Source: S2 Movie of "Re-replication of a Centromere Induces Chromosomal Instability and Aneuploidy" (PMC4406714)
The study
The authors use budding yeast (Saccharomyces cerevisiae) in which replication controls can be switched off with galactose, so that an origin (ARS317) placed near the centromere of chromosome V (CEN5) fires again and the centromere is copied an extra time. They ask how this affects chromosome segregation.

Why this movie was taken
To view marked centromeres together with the spindle in one live haploid cell, after about 3 h in galactose, without nocodazole. The DNA damage response to this treatment is used to hold cells in metaphase. Red: tdTomato-tagged Tet repressor, bound to a tet operator array 2 kb left of CEN5; the fusion protein has no nuclear localization signal. Green: GFP-Tub1 (microtubules, spindle). Blue: DNA (Hoechst). Single panel, three channels overlaid, one fixed Z-plane, 100x objective, 30°C. One frame every 6 s for 10 min; the printed clock (min:s) runs from 00:06 to 10:06. Red and blue are bleach-corrected. No scale bar.

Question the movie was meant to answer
How do the marked CEN5 regions behave over time, relative to each other and to the spindle?

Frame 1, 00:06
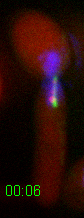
This haploid cell appears to be held in metaphase: its DNA is still one continuous mass stretched through the neck between the rounded mother and a long bud, with about a third of it on the bud side, and a short, straight GFP-Tub1 spindle with brighter ends lies in that bud-side part. Faint astral microtubules leave both ends of the spindle, one running far down the bud's side and one along the mother's side, so both cell bodies could pull on it. The bud's length probably reflects continued polarized growth during the checkpoint arrest.

In budding yeast, each kinetochore normally binds a single microtubule. Sister centromeres attach to opposite spindle poles, and cohesin resists the pull, so tension stabilizes the attachments. Sister CEN5 regions can separate along a metaphase spindle while their chromosome arms remain joined. Here ARS317 may have re-fired and copied CEN5 again, so the cell may have more than two centromeres to attach and hold together. The movie asks whether these copies stay paired, biorient or move to one pole.

TetR-tdTomato marks the DNA beside CEN5, not the kinetochore itself, and without a nuclear localization signal its unbound pool fills the cytoplasm. Three TetR signals lie along the spindle: a bright focus near the bud-side pole, a weaker one adjoining it, and another weak one inside the mother-side pole. One pair of sisters would give at most two, so this is what an extra CEN5 copy would look like, although a stretched array could also resolve as two spots. One focal plane cannot settle attachment.

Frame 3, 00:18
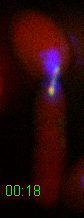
The whole spindle is being pulled back toward the mother. In 12 s both poles move that way and the spindle tilts, so it now crosses the neck with its mother-side pole against the main DNA mass. Its length changes little, so this is repositioning rather than anaphase elongation. Faint astral microtubules show at both ends: one follows the mother's side, a second begins to cross the mother from the same pole, and the bud fibre shifts back along the bud's side about as fast as the pole. The mother is therefore probably pulling, most likely through cortical dynein, and dragging the bud fibre along. The DNA already in the mother barely moves, but the bud-side chromatin withdraws with the spindle, its share falling from about a third to about an eighth.

All three TetR foci travel with the spindle and hardly change their places on it. The bright one stays just inside the bud-side pole, which suggests attachment to that pole; it goes from lying partly beside the spindle to overlapping it, perhaps through spindle rotation. A weak focus sits just inside the mother-side pole, and the third lies between them, nearer the bright one. CEN5 copies thus appear to be spread over both halves of the spindle, but out-of-focus copies make brightness an unsafe guide to number.

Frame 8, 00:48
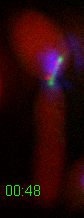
The spindle finishes its slide into the mother and then stalls. Most of the travel comes early, and by 00:42 both poles have almost stopped, with the mother-side pole beside the DNA mass and the other just at the neck. Pole-to-pole distance stays nearly constant, consistent with continued metaphase arrest. A faint astral microtubule stretches from the mother-side pole across the mother at 00:24–00:30 and is hard to see by 00:36, as the spindle slows, so the pull may have ended when this contact was lost; loss of focus would look the same. The bud fibre also fades.

Three TetR foci remain strung along the spindle. The bright one overlapped the bud-side pole, but now sits inward and to one side, leaving the GFP-Tub1 pole signal separate. The gap persists after the spindle stalls, so delay between channels is unlikely to explain it. Rotation about the spindle's long axis could reveal an existing offset. Alternatively, this copy's microtubule lengthened or its attachment loosened, so stable attachment to this pole is less secure. The second focus stays just inside the mother-side pole, and the third lies between, nearer the bright one. With copies on both halves, at least some CEN5 regions are probably pulled toward opposite poles.

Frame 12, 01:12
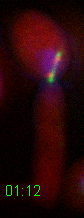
CEN5 copies now look divided between the two halves of a metaphase spindle. The separate middle focus is lost at 00:54, just as the one inside the mother-side pole brightens and becomes elongated; the neck-side focus persists inside its own pole, with little TetR signal between the two groups. The third signal has probably closed up with the mother-side one, although a change of focus could contribute. Two groups on opposite halves are what bioriented CEN5 regions would look like, with pericentromeric chromatin stretched between them, but an extra copy would then share one pole's half.

The neck-side CEN5 region returns to the spindle, overlapping GFP-Tub1 by about 01:06 while remaining slightly inward of the pole. Its return weakens the idea of lasting detachment. Spindle rotation or swivelling of the centromere on its microtubule fits better.

The spindle's stall was only a pause: it creeps slightly farther into the mother until about 01:06 at nearly constant length, so there is no sign of anaphase. A faint astral fibre shows again along the bud's side by 01:06–01:12. The Hoechst dimming comes with a rise of the background outside the nucleus, so it is probably a change in display correction rather than DNA loss.

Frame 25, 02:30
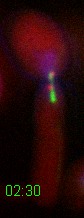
The spindle reverses and is pulled back into the bud. It creeps toward the neck until about 01:54, its leading pole pauses, and most of its final advance comes after 02:18. By 02:30 it lies straight through the neck, while the DNA mass stays largely in the mother. During the slow phase an astral microtubule lengthens along the bud's side, and once the advance begins its far end nears the bud tip. A second fibre shows from the mother-side pole from about 01:54. Dynein pulling on the long bud fibre is the likely motor; in other work on arrested yeast, spindle movements through the neck coincide with an astral microtubule sliding along the cortex (PMC6080947).

The mother-side TetR signal resolves into two foci at 02:00–02:06, so three are again visible, two of them in the mother half. The two groups lie closer by 01:48, are closest around 02:12–02:24, then part by 02:30. The mother-side pole blurs around the same time, so out-of-plane tilt could explain much of this, although elastic recoil of stretched pericentromeric chromatin is also possible. Spindle length ends near its starting value, arguing against anaphase.

The bud-side CEN5 focus now trails its GFP-Tub1 tip by about twice as far as before. Its kinetochore microtubule may have lengthened, or the bright bar may include an astral microtubule beyond the pole. The mother-side signal sits beside its pole, so the split arrangement persists.

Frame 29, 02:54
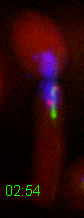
The whole spindle is drawn through the neck into the bud, and part of the nucleus's DNA goes with it. Both poles advance together, fastest before 02:42, and pole-to-pole distance barely changes. The two DNA lobes joined through the neck at 02:54 are therefore a nucleus squeezed across it, not anaphase segregation. The bud's share of Hoechst signal grows to about two fifths; the sharp rise at 02:54 is a whole-channel brightness change.

A GFP-Tub1 fibre now runs from the leading tip down the bud's side nearly to the bud tip. Its bright speckles move deeper by the same distance as the pole in each interval, so the microtubule is sliding bodily along the bud cortex. In other yeast work such sliding is a hallmark of cortical dynein (PMC6080947), which is the likely motor. A second fibre trails from the mother-side pole back into the mother.

The bright bud-side CEN5 region and the outer mother-side one ride along at nearly constant separation, on opposite sides of the spindle, consistent with biorientation under tension. From 02:42 a third, weaker TetR focus separates from the mother-side one and lies between them, so an extra copy seems to share the mother half. The bud-side focus keeps about the same gap from the tip, so continued microtubule lengthening is unlikely. The bright bar reaches beyond the DNA, favouring an astral contribution. The outer focus crosses its pole and ends beside it, perhaps through spindle rotation.

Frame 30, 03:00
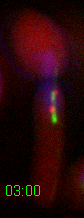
The spindle is drawn still deeper into the bud, now with its mother-side pole clearly past the neck. Both poles advance by a similar amount in 6 s, so this is still transport of a metaphase-length spindle rather than anaphase. The GFP-Tub1 fibre along the bud's side, whose far end lies close to the bud tip, keeps sliding forward with the pole, while another trails from the mother-side pole back through the neck, so astral microtubules reach both cell bodies. The back-and-forth travel may reflect which side's motors dominate; here the bud side is winning. The drop in Hoechst brightness is a display change, and nearly half of the DNA signal now lies in the bud.

Three TetR foci are distinct on the spindle: the bright one in the bud-side half, a weak one near the middle and another beside the mother-side pole. A single pair of sisters could give only two, so an extra CEN5 copy is the simplest reading, though one stretched array could also split. All three ride along. The bright one moves slightly farther than its tip, narrowing their gap and coming closer to the spindle axis, while its separation from the outer mother-side focus barely grows. Slight rotation or small kinetochore-microtubule shortening could explain this; the split arrangement holds.

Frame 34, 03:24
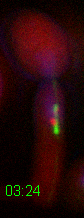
The metaphase spindle keeps being hauled into the bud, at a fairly steady pace that eases over the last 6 s for the leading tip. Both poles advance and spindle length stays the same or shrinks slightly, so this is still transport, not anaphase. Speckles on the bud fibre keep moving with the pole, while its far end stays close to the bud tip. The microtubule is therefore sliding along the cortex and getting shorter between pole and tip, probably by losing tubulin at its far end; dynein remains the likely motor. From the mother-side pole another astral fibre stretches back through the neck, lengthening as that pole recedes, so it may grow or slide while staying in contact with the mother. About half of the Hoechst signal now surrounds the spindle in the bud while the rest stays in the mother, so the nucleus probably still spans the neck.

The bud-side CEN5 region keeps roughly its distance from the tip. The middle and outer TetR foci remain distinct until 03:18. The outer one dims after 03:12, and by 03:24 the two look like one weak, elongated signal on the spindle. Rotation out of the focal plane is likely; partial recoil of the pericentromere is possible. Loss of biorientation is not shown.

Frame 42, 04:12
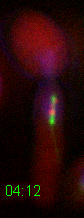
The spindle reaches its deepest point in the bud at about 03:36–03:48, then reverses toward the neck, with both poles retreating together at nearly constant length. The cell is still shuttling a metaphase spindle. The bud fibre's far end lies by the bud tip until 03:36, leaves it at 03:42–03:48, and keeps drawing back faster than the pole, so by 04:12 the fibre is about 40% shorter and slants to the bud's side. This astral microtubule has shortened and probably lost its cortical grip, ending the bud-ward pull. The mother-directed fibre stays sharp through the neck until about 03:54 and then blurs without disappearing, so dynein pulling from the mother and elastic recoil of the nucleus stretched across the neck are both plausible.

The outer mother-side CEN5 focus reappears beside its pole from 03:30, so its earlier dimming was probably rotation or focus. The bright bud-side focus swings onto the spindle axis, keeping its distance from the tip. The third TetR focus moves between them: it stands apart at 03:36, almost merges with the bright one at 03:48–03:54, and stands apart again at 04:00. This mobile signal may be an extra CEN5 copy without a settled place on the spindle, or one seen at changing angles as the spindle rotates. Split, probably bioriented copies survive the reversal.

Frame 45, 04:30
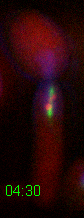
The metaphase spindle keeps retreating toward the neck, slowly until 04:24 and then with a larger step in the last 6 s. Both poles move together at nearly constant length, so the cell is still shuttling its spindle without entering anaphase. The GFP-Tub1 fibre ahead of the bud-side pole shortens steadily, its brighter far end drawing in toward the pole, and by 04:30 it is about two thirds of a spindle length long. Shortening of this astral microtubule fits the loss of bud-ward pull. Behind the mother-side pole a diffuse GFP-Tub1 streak still passes through the neck, probably an astral fibre out of focus, so mother-side pulling and nuclear recoil both remain possible.

The CEN5 regions stay spread over opposite halves of the spindle. At 04:18 the third TetR signal merges with the bright bud-side focus, drawing it out toward its partner; by 04:24 it stands between the two, and by 04:30 it adjoins the mother-side focus, leaving the bud-side one compact. A mobile extra copy would explain this; spindle rotation changing the view, or brief pericentromere stretching, could contribute. The outer mother-side focus ends farther inward from its pole, without a lasting change in its separation from the bud-side one.

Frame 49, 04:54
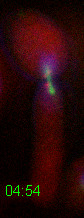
The metaphase spindle is carried out of the bud and ends astride the neck, its mother-side pole entering the DNA mass. The largest step comes by 04:36, followed by steadier retreat. Both poles move together at nearly constant length, so anaphase still has not begun. The GFP-Tub1 fibre ahead of the bud-side pole is still visible at 04:36 but shrinks to a stub by 04:48–04:54, consistent with lost bud-ward pulling. A GFP-Tub1 spot appears at the far mother cortex from 04:48. It may be the end of an astral microtubule whose shaft is out of focus, which would favour dynein pulling in the mother, but nuclear recoil remains possible. Chromatin leaves the bud with the spindle, its share falling from about half to about a quarter. From 04:48 the bud-side pole swings sideways, which suggests it is trailing while the neck confines the rest of the spindle.

The CEN5 groups keep nearly the same separation. The mother-side signal is elongated and at 04:54 resolves into two TetR foci, one on each side of the spindle axis, while the bud-side focus sits beside the axis. An extra copy in the mother half, turned into view by rotation, fits better than detachment. The split arrangement therefore persists; the late dimming, along with the blurred mother-side pole, is probably loss of focus.

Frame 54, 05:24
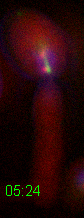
The metaphase spindle is drawn completely into the mother: its trailing pole clears the neck by about 05:12, then advances more slowly. Both poles travel the same way at roughly constant length, so anaphase still has not begun. The main DNA mass moves much less, and the leading pole ends at its far edge, which recoil of a stretched nucleus alone would not easily produce. Active pulling from the mother, probably by dynein, now seems likelier; diffuse GFP-Tub1 ahead of this pole and a steady spot at the far mother cortex could be parts of one astral microtubule, but no continuous fibre joins them. The bud's share of Hoechst signal falls below a tenth.

The bud-side CEN5 region ends almost level with its pole, closing the earlier gap. Loss of an astral stub beyond the pole, or kinetochore-microtubule shortening, could explain this. In the mother half two weaker TetR foci are resolved at 05:00–05:18, then blend into one elongated signal, so three signals are again present, one in the bud-side half and two in the other. The mother-side pair lies somewhat farther from its partner, partly because the spindle probably tilts back into focus. The split arrangement survives.

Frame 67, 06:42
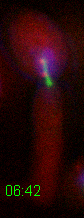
The spindle's pull into the mother gives out, and it is drawn back toward the bud. It moves deeper until about 05:48, when its leading pole shows as a compact GFP-Tub1 spot, then reverses after about 06:06. The return is fastest by 06:42, when the bud-side pole enters the neck. Nearly all the DNA is now in the mother; it shifts the same way as the spindle and back, but much less. At 05:42 an astral fibre links the leading pole with the region of the earlier cortical spot, and it has shortened by 05:48. Seen again at full length at 06:12–06:18, it shrinks by 06:30 and is gone by 06:36. The mother-side pull thus probably fails as this microtubule loses its contact, although loss of focus would look similar. From 05:48 a faint fibre also leaves the bud-side pole through the neck into the bud, a possible track for renewed dynein pulling there.

The bud-side CEN5 region again trails its tip, with a thick GFP-Tub1 segment beyond it projecting past the DNA. An added astral microtubule explains this more readily than a lengthened kinetochore microtubule.

Around 06:18–06:30 the mother-side TetR signal is weak and closer to its partner, but by 06:42 two foci stand at nearly their earlier spacing. At 06:36 weak signal lies at both the inner and the outer position, so different copies may come into focus in turn; rotation or brief pericentromere recoil could also contribute. The split persists, without sustained anaphase elongation.

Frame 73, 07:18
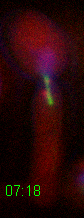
The bud-ward pull strengthens and draws the metaphase spindle through the neck. It moves slowly until about 06:54, then faster, with the largest step around 07:12. Both poles advance by similar amounts and the spindle barely lengthens, so this is still transport, not anaphase. A faint astral microtubule shows along the bud's side from about 06:54, and its far end lies well down the bud by 07:18, so dynein pulling on it remains the likely motor. A short fibre also points back into the mother. Less than a fifth of the DNA signal has entered the bud, and the mother-side pole is drawn to the neck-facing edge of the rest. Force on the spindle thus seems to reach the bulk chromatin with a delay, probably because the chromosome arms and nucleus deform and lag.

The bud-side CEN5 region keeps roughly its distance behind the GFP-Tub1 tip, travelling beyond the dense DNA. It swings off the spindle axis around 06:54–07:00, then comes back against it, as swivelling or spindle rotation would produce. The mother-side signal stays near its pole and at 07:06–07:12 splits into two weak TetR foci on opposite sides of the axis; by 07:18 one, opposite the bud-side focus, dominates at slightly reduced spacing. Split copies persist, consistent with biorientation; the bud-side focus's final blur is probably defocus.

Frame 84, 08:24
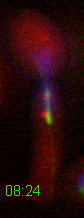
The bud-ward pull resumes after a brief pause around 07:30 and carries the whole metaphase spindle through the neck at a fairly steady pace. A GFP-Tub1 fibre along the bud's side lengthens from about 07:36 and reaches close to the bud tip by 08:12–08:24. From about 07:48 its speckles move forward by about as much as the pole, so the astral microtubule is sliding along the cortex as well as growing, as dynein pulling would produce. A second fibre trails from the mother-side pole into the mother. The bud's share of Hoechst signal rises from about a fifth to over two fifths while a DNA bridge still spans the neck, so chromatin is following.

The bud-side CEN5 region swings off the axis at 07:30, returns, then moves closer to its pole. The mother-side signal broadens and, in several frames from 07:48, resolves into two TetR foci side by side near the pole, so three signals are visible, two of them in the mother half. The distance between the halves grows clearly between 08:00 and 08:12 and stays wider at 08:24. Kinetochore-microtubule shortening that stretches the pericentromere would fit biorientation under tension; less tilt could contribute. The spindle lengthens only modestly, less than expected for anaphase, and the mother-side pole's final blur makes its end uncertain.

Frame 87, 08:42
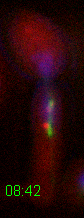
The bud-ward pull strengthens and carries the metaphase spindle well clear of the neck. Both poles advance in every frame, with steps growing towards 08:42. A faint GFP-Tub1 fibre persists along the bud's side to near the bud tip, and its speckles move forward with the pole, so the astral microtubule is still sliding along the cortex, probably pulled by dynein. A shorter fibre trails from the mother-side pole toward the neck. Chromatin around the spindle moves deeper with it and now makes up nearly half of the Hoechst signal. The mother's DNA stays behind against the neck, and the bridge between the two looks thin. This still looks like a nucleus stretched through the neck, because the two poles travel the same way and pole-to-pole distance grows only slightly.

The bud-side CEN5 region stays beside the spindle but trails its tip by slightly more. The earlier widening between the CEN5 groups hardly progresses, so it was probably a limited stretch or tilt change rather than the start of segregation. In the mother half two weak TetR foci remain, one near the pole and one farther inward, and they lie farther apart along the spindle by 08:42. With the bright bud-side focus this makes three signals, as an extra CEN5 copy would give; one extended array remains an alternative.

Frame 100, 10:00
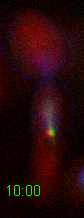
The bud-ward pull carries the metaphase spindle to its deepest point in the bud at about 09:18, then gives way. By 09:36 both poles have moved back toward the neck; the bud-side pole pauses until 09:48, then retreats further. The GFP-Tub1 fibre ahead of this pole reaches the bud tip until about 09:12, but by 09:18 its visible end has left the tip. It remains visible as the spindle withdraws and is about half a spindle length long at 10:00. Release from the tip cortex, followed by shortening of this astral microtubule, would explain the reversal, with recoil of the stretched nucleus or mother-side pulling drawing the spindle back. About half of the DNA signal lies around the spindle in the bud and moves back with it.

The bud-side CEN5 region trails the tip during the advance, but ends beside a compact pole from 09:36. This again suggests that the longer bar included astral microtubules, although kinetochore-microtubule shortening remains possible. Two TetR foci are distinct in the mother half until 09:12, one near the pole and one nearer the middle, giving three in all; afterwards only one can be made out there. The mother-side pole and its CEN5 signal blur during the retreat, so the apparent spindle shortening is probably tilt, and the mother-side copies cannot be followed reliably now. No anaphase elongation appears.

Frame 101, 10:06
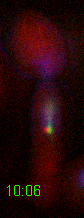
The metaphase spindle is still slipping back toward the neck as the movie ends. The bud-side pole takes a small further step, and the CEN5 region beside it moves by nearly the same amount in the same direction. Moving together through another step supports continued attachment to this pole, although TetR marks DNA near the kinetochore and cannot prove it. Only a short GFP-Tub1 fibre remains ahead of the pole, no longer reaching the bud tip, consistent with lost bud-ward pulling, so recoil of the stretched nucleus or pulling from the mother could drive the retreat.

The mother-side half stays blurred, probably tilted out of the plane, so neither its CEN5 signals nor the true spindle length can be read here. DNA still lies on both sides of the neck, about half on each. Over the ten minutes the spindle shuttled repeatedly between mother and bud without sustained elongation, as expected of a checkpoint-held cell. In the clearer frames three TetR foci were resolved, usually a bright one in the bud-side half, a weaker one nearer the other pole and a third between them or beside the second. This fits an extra CEN5 copy on a spindle whose other copies are split between its halves, though one plane cannot exclude a stretched array.

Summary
The cell holds a short metaphase spindle inside a nucleus that spans the bud neck. Kinetochore microtubules pull sister centromeres toward opposite poles against cohesin, while cytoplasmic astral microtubules can move the whole spindle.

The GFP-Tub1 spindle starts on the bud side (00:06), slides into the mother (about 01:06), then travels through the neck to a deep point in the bud (about 03:42). It returns to the mother (about 05:48), re-enters the bud, goes deepest at about 09:18 and is retreating at 10:06. Both poles mostly travel together without sustained elongation, so this is transport, not anaphase, consistent with checkpoint arrest. During both bud-ward advances a long astral fibre slides along the bud's side at the pole's speed, as cortical dynein would make it; both reversals come as its end leaves the bud tip. Fibres also reach into the mother. About half of the chromatin enters the bud at the deepest points, and almost none is there at 05:48–06:30.

The TetR-marked CEN5 regions ride along. In many frames there are three foci: a bright one in the bud-side half, a weaker one nearer the mother-side pole, and a third that changes place between them.

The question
The movie answers this largely. Marked CEN5 regions remain spindle-associated and lie split between its halves, as expected for biorientation. Three are resolved repeatedly (00:06–00:48, 02:42–03:18, 05:00–05:18, 08:36–09:12), one more than a single pair of sisters can give, so an extra CEN5 copy is the simplest explanation. The third focus mostly sits in the mother half or near the middle, but nears the bright focus at 00:06 and again around 03:48–04:18. The two outer groups narrow near 02:18 and 06:18–06:30 and widen at 08:12–08:36, but they neither merge lastingly nor segregate.

At 10:06 the bud-side focus still sits beside its pole, while the mother-side copies are too blurred to follow. One focal plane cannot give an exact copy number: the bright focus could hide a fourth copy, and a stretched array could look like two. A marker beside CEN5 cannot prove attachment or tension, the movie does not show how the extra copy would segregate, and it includes no control cell.

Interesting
1. Each bud-ward excursion ends as the bud astral microtubule leaves the bud tip (03:42, 09:18), about 5.5 minutes apart. Release and shortening there could switch off the pull. The timing is clear in two excursions; the cause is moderately likely. In other arrested yeast, movement through the neck coincides with such sliding (PMC6080947). Test: track many cells in 3D, with and without Dyn1, Num1 or Kar9, and sever the fibre by laser before it reaches the tip.

2. Chromatin lags the spindle: less than a fifth is in the bud at 07:18, but nearly half by 08:42. Chromosome arms and nucleus may deform, storing elastic recoil that aids retreat. The lag is clear; recoil is a guess. Test: image the nuclear envelope and arm or rDNA markers, and look for retreat when motors and astral microtubules are removed.

3. The third CEN5 focus shifts between the halves (merged with the bright focus at 04:18, beside the mother-side one at 04:30). It could be an extra centromere whose attachment is unsettled, or a copy seen from changing angles. I am undecided. Test: fast 3D imaging with kinetochore and Spc42 markers, against cells without re-replication.

